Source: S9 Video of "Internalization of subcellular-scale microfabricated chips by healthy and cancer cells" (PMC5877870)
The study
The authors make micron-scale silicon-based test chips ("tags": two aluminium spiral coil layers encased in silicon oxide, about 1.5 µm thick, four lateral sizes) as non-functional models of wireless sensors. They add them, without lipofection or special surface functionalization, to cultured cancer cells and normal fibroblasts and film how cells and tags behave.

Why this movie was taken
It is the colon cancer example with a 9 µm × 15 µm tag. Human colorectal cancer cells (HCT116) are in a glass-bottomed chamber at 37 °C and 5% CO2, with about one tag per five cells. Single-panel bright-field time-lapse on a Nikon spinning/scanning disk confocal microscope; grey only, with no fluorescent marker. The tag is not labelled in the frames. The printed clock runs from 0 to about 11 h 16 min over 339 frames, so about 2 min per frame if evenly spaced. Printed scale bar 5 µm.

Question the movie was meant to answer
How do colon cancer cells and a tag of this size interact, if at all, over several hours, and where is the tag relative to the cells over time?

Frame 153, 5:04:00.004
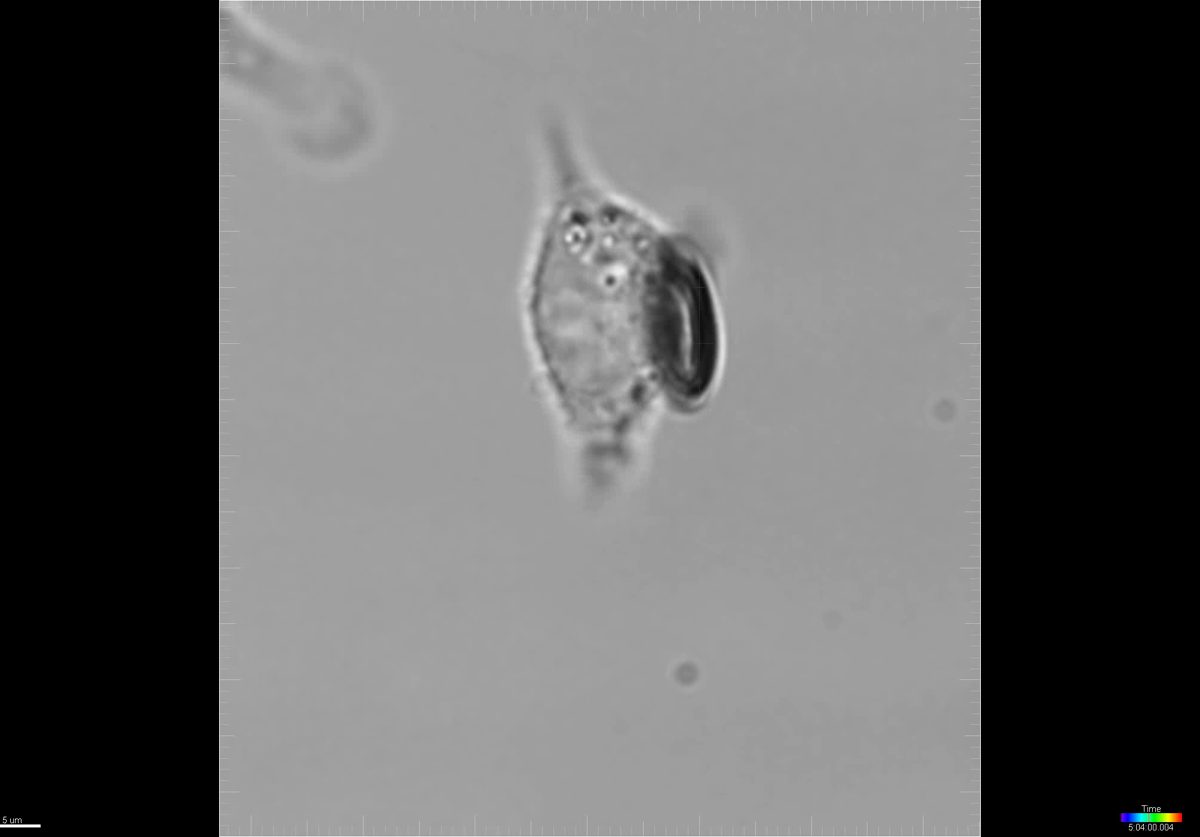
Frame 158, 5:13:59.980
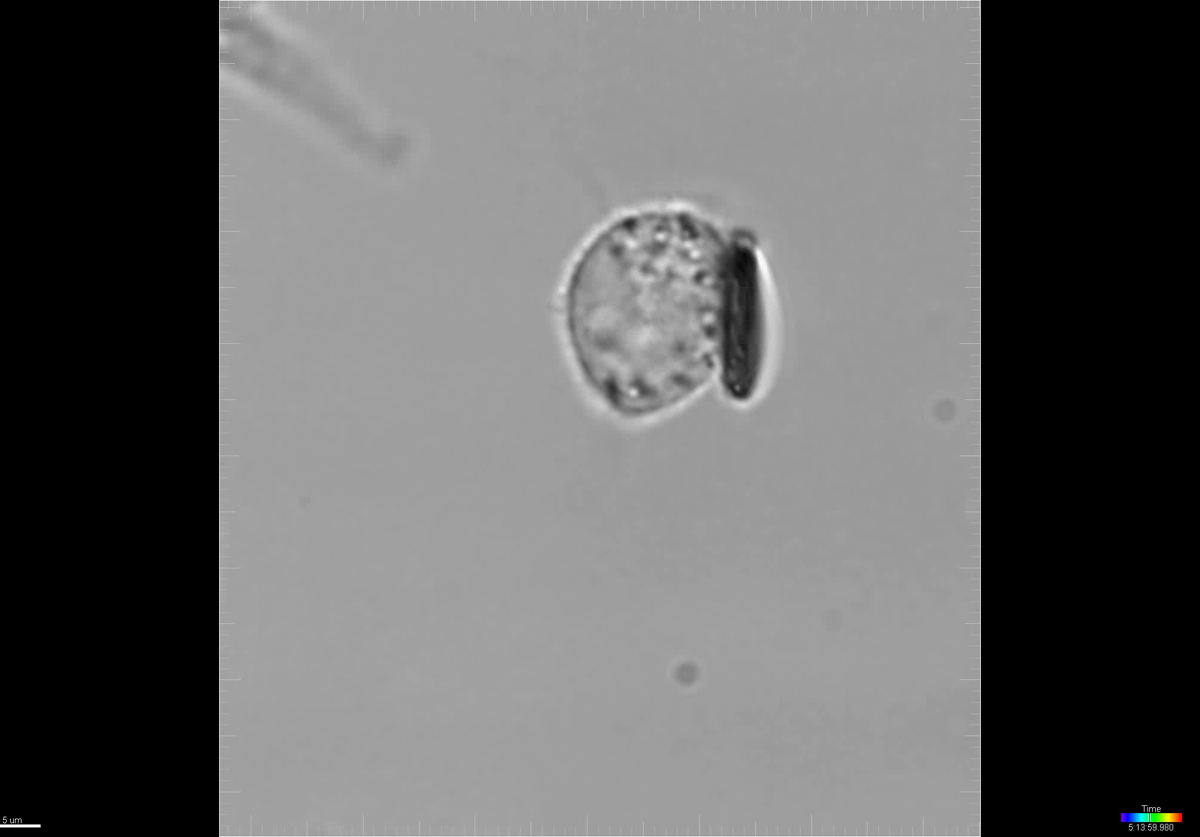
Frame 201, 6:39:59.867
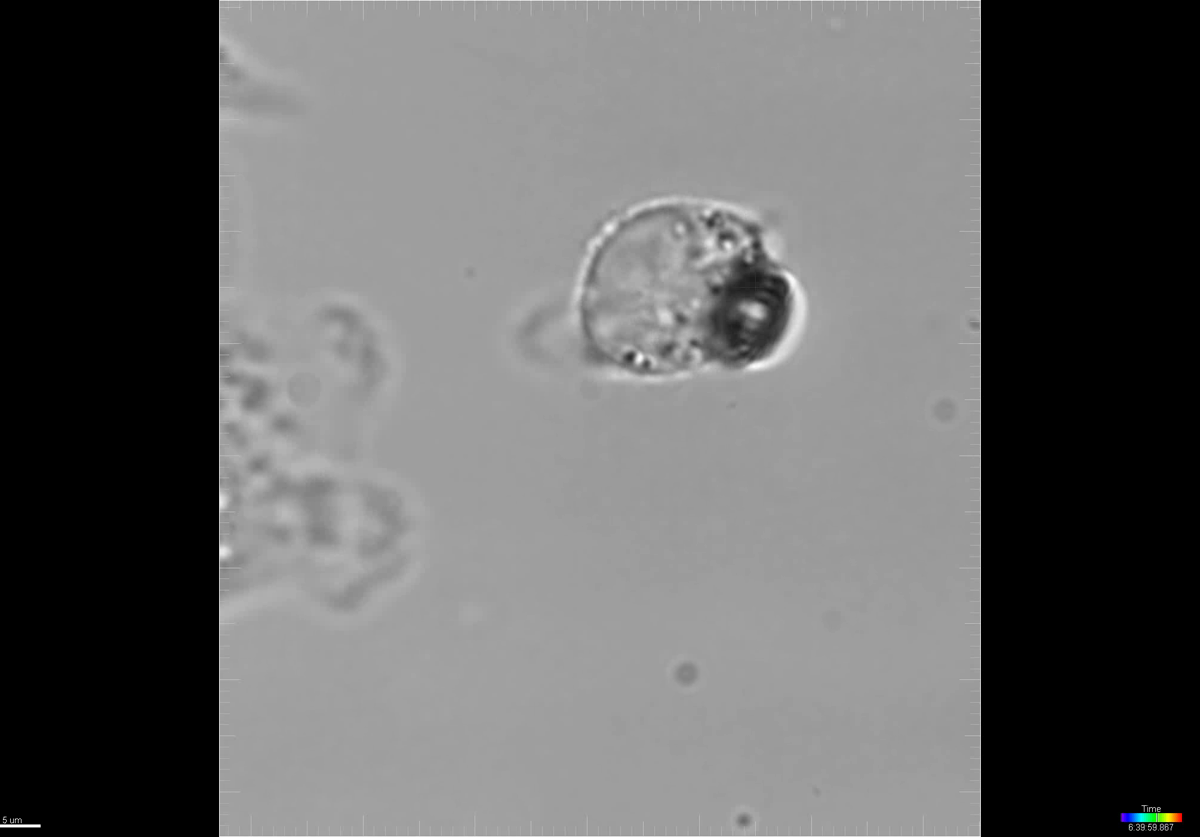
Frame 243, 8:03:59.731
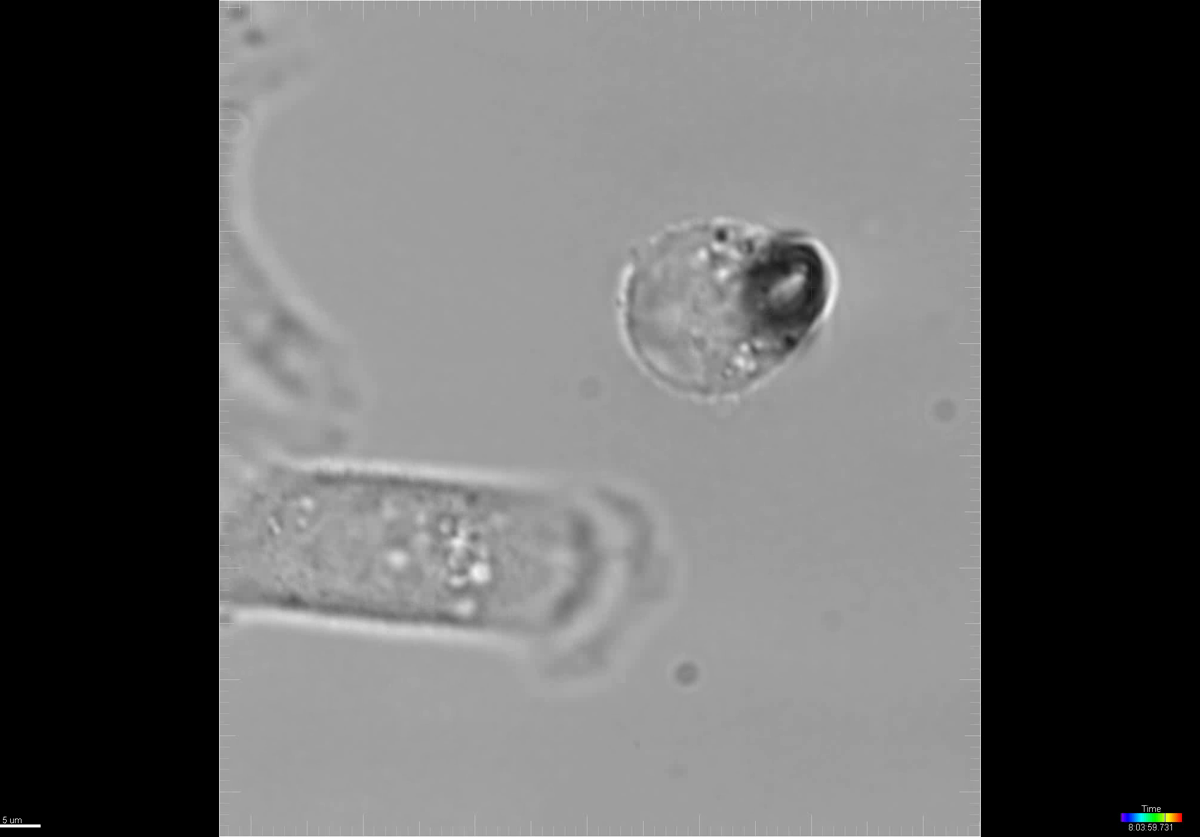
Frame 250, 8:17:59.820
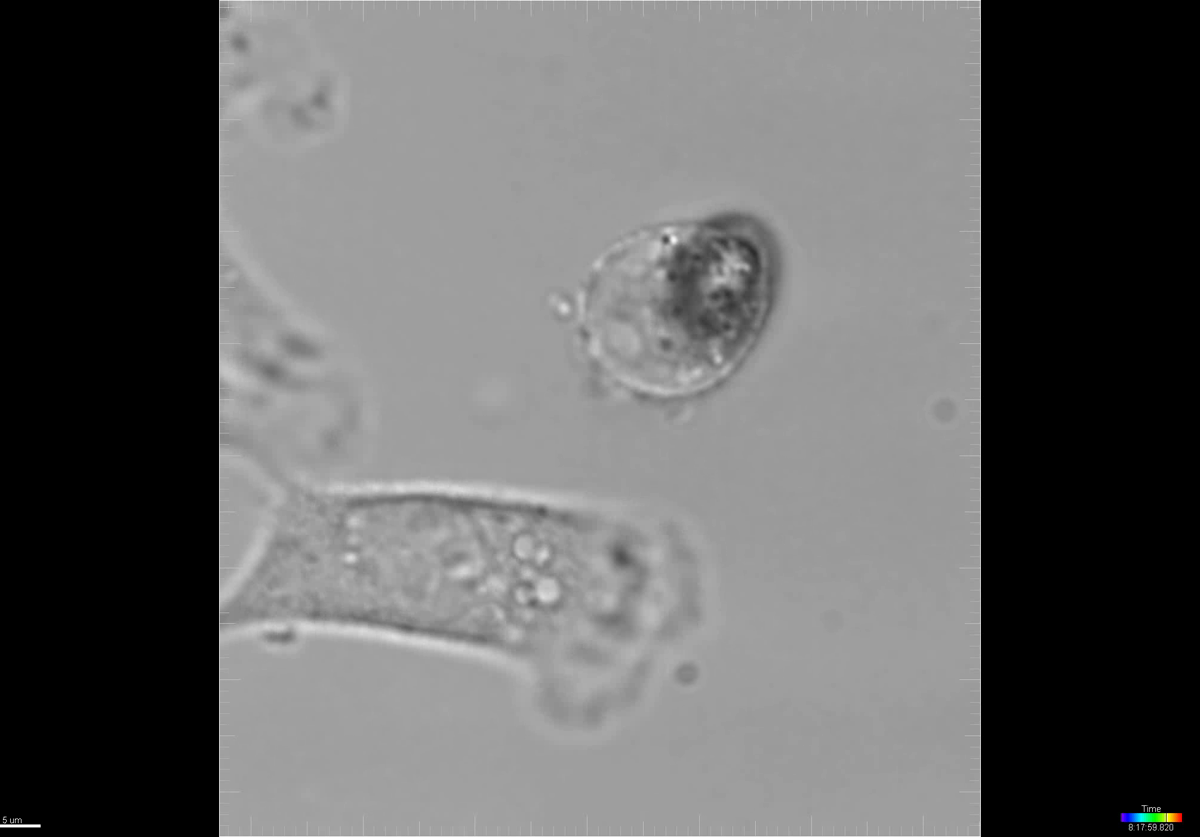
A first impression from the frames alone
The cell rounds before engulfment and stays round for six hours without dividing. Seen: both processes retract within about 10 min (5:04-5:14) while the tag is still on the flank. The cell never respreads or forms a furrow, while neighbours in the same field crawl and spread. Rounding therefore precedes visible uptake, so it is not simply a consequence of having the tag inside. Inference: rounding could release adhesion-bound membrane and cortex for wrapping, could follow from frustrated uptake of a stiff plate, or could be mitotic arrest or early injury that happens to help uptake. The order of events is clear; causality is not, from one cell.

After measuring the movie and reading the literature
Colon cancer cell rounds, then swallows a chip
In one film, one colon cancer cell that had held a microchip against its side for about two and a half hours balled up within about 12 minutes, appeared to take the chip in over the next hours, and was still round and undivided when the film ended six hours later; why it rounded was not tested.

The cause of this rounding could not be tested: there is no DNA, adhesion or viability marker, no optical section of this cell, and no matched tag-free control. What can be checked is the order of events in 1 cell.

That order holds. A crawling HCT116 cell met a 9 x 15 µm tag, which stood edge-on against its flank by about 2:42. Between frames 152 and 158, about 12 min, the span of cell plus tag fell from 402 to 256 px and its aspect ratio from 1.50 to 1.06, with the tag still outside. For the remaining six hours it stayed compact (median aspect ratio 1.21, maximum 1.51), and no furrow appeared. Neighbours stayed spread.

Several measurements weaken the clean story. In frames 120-152 the cell had already shortened, at times to a span of 301 px and aspect ratio 1.19, within the later round range. The tag overlapped its edge, with ruffle-like haze at the tip, before rounding. Rounding thus precedes visible enclosure but not engagement, and an effect of attempted uptake is not excluded.

Among other movies, clear rounding of a spread cell before enclosure appears in 0 of 4 uptake events; S1 shows a pear-shaped cell becoming round, then spreading. Respreading is clear in 3 of 4 and likely in S10. In two, uptake proceeds with the cell spread or spreading, though in other cell types. One fibroblast stays compact around its tag long after neighbours flatten. Many tag-free HCT116 cells in S10 are also round for hours.

I favour non-mitotic loss of adhesion in an engaged cell (45%). Nucleus-like features at 226-264 and 299-303 argue against mitosis then, but 155-215 is unreadable, so delay and slippage remain (15%). Blebs, debris and abrupt smoothing at 303-305 keep injury open (30%). Membrane release for wrapping is least supported (10%).

The paper prints this same sequence but in its text mentions only shape change 'right after' uptake. Rounding of interphase cells after partial adhesion loss is known (PMC10165398), as are links of adhesion state to bead uptake (PMC10030191) and of rounding to entosis (PMC5505699). What remains is one cell showing this order with a chip: real, ordinary in kind, causally open.

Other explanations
1. Injury or early death, perhaps coincidental (about 30%). For: blebs, debris, no respreading for six hours, abrupt smoothing at 303-305 with briefly stiller contents. Against: contents and tag still shift to the end and the outline stays sharp. The paper reports no bulk viability loss, which says nothing of this cell.
2. Mitotic entry, delay and slippage (about 15%). For: fast rounding, mottled interior at 158-200, nucleolus-like discs visible only later. Against: no plate or furrow seen; but nuclear features are also poor before rounding, so their absence is weak evidence either way. In S5 one melanoma cell rounds and visibly divides (frames 66-80), so the films can show a division.
3. Rounding releases membrane or cortex to wrap the plate (about 10%). For: only the order of events in 1 cell. Against as a general need: 2 of 4 other events proceed with the cell spread or spreading (S6 frames 110-150; S1 frames 66-133). Both are other cell types, so a need specific to HCT116 is not excluded.
4. Focus, splice or segmentation artefact: rejected for the rounding, which is plain by eye; not rejected for the change at 303-305.

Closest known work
Nearest: PMC10165398 (opened in passages). Same: interphase cells round actively after partial adhesion loss, via ROCK and myosin. Differs: enzyme-induced, no particle. What is left as new is one unlabelled cell rounding while in contact with a large rigid plate, before visibly enclosing it.
PMC10030191 (opened in passages): substrate stiffness changes uptake of 0.8 and 2.4 µm beads by cancer cells, non-monotonically; cells on soft gel are rounder. Same: link between adherence and uptake. Differs: population data, small beads, no order of events.
PMC5505699 (opened in passages): mitotic rounding drives entosis. Same: rounding tied to engulfment. Differs: the rounded cell is the one taken in; hosts stay adhered.
Not opened, abstract openings only: PMC7304309 (limits on large-particle phagocytosis), PMC7279308 and PMC8446022 (chips in cells).

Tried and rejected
First segmentation merged background and neighbours before frame 118; redone with background subtraction, still approximate before 150. Frame-to-frame similarity as a viability test is indecisive: the neighbour leaves its patch and focus wanders. Search for a metaphase plate or nuclear breakdown in contrast-stretched crops: unreadable at 155-215. S10 as tag-free control: its cells are mostly round throughout (film 7:18), so it cannot give the rate at which spread cells round. It does show many tag-free HCT116 cells round over hours, which speaks against prolonged roundness being special to tags.

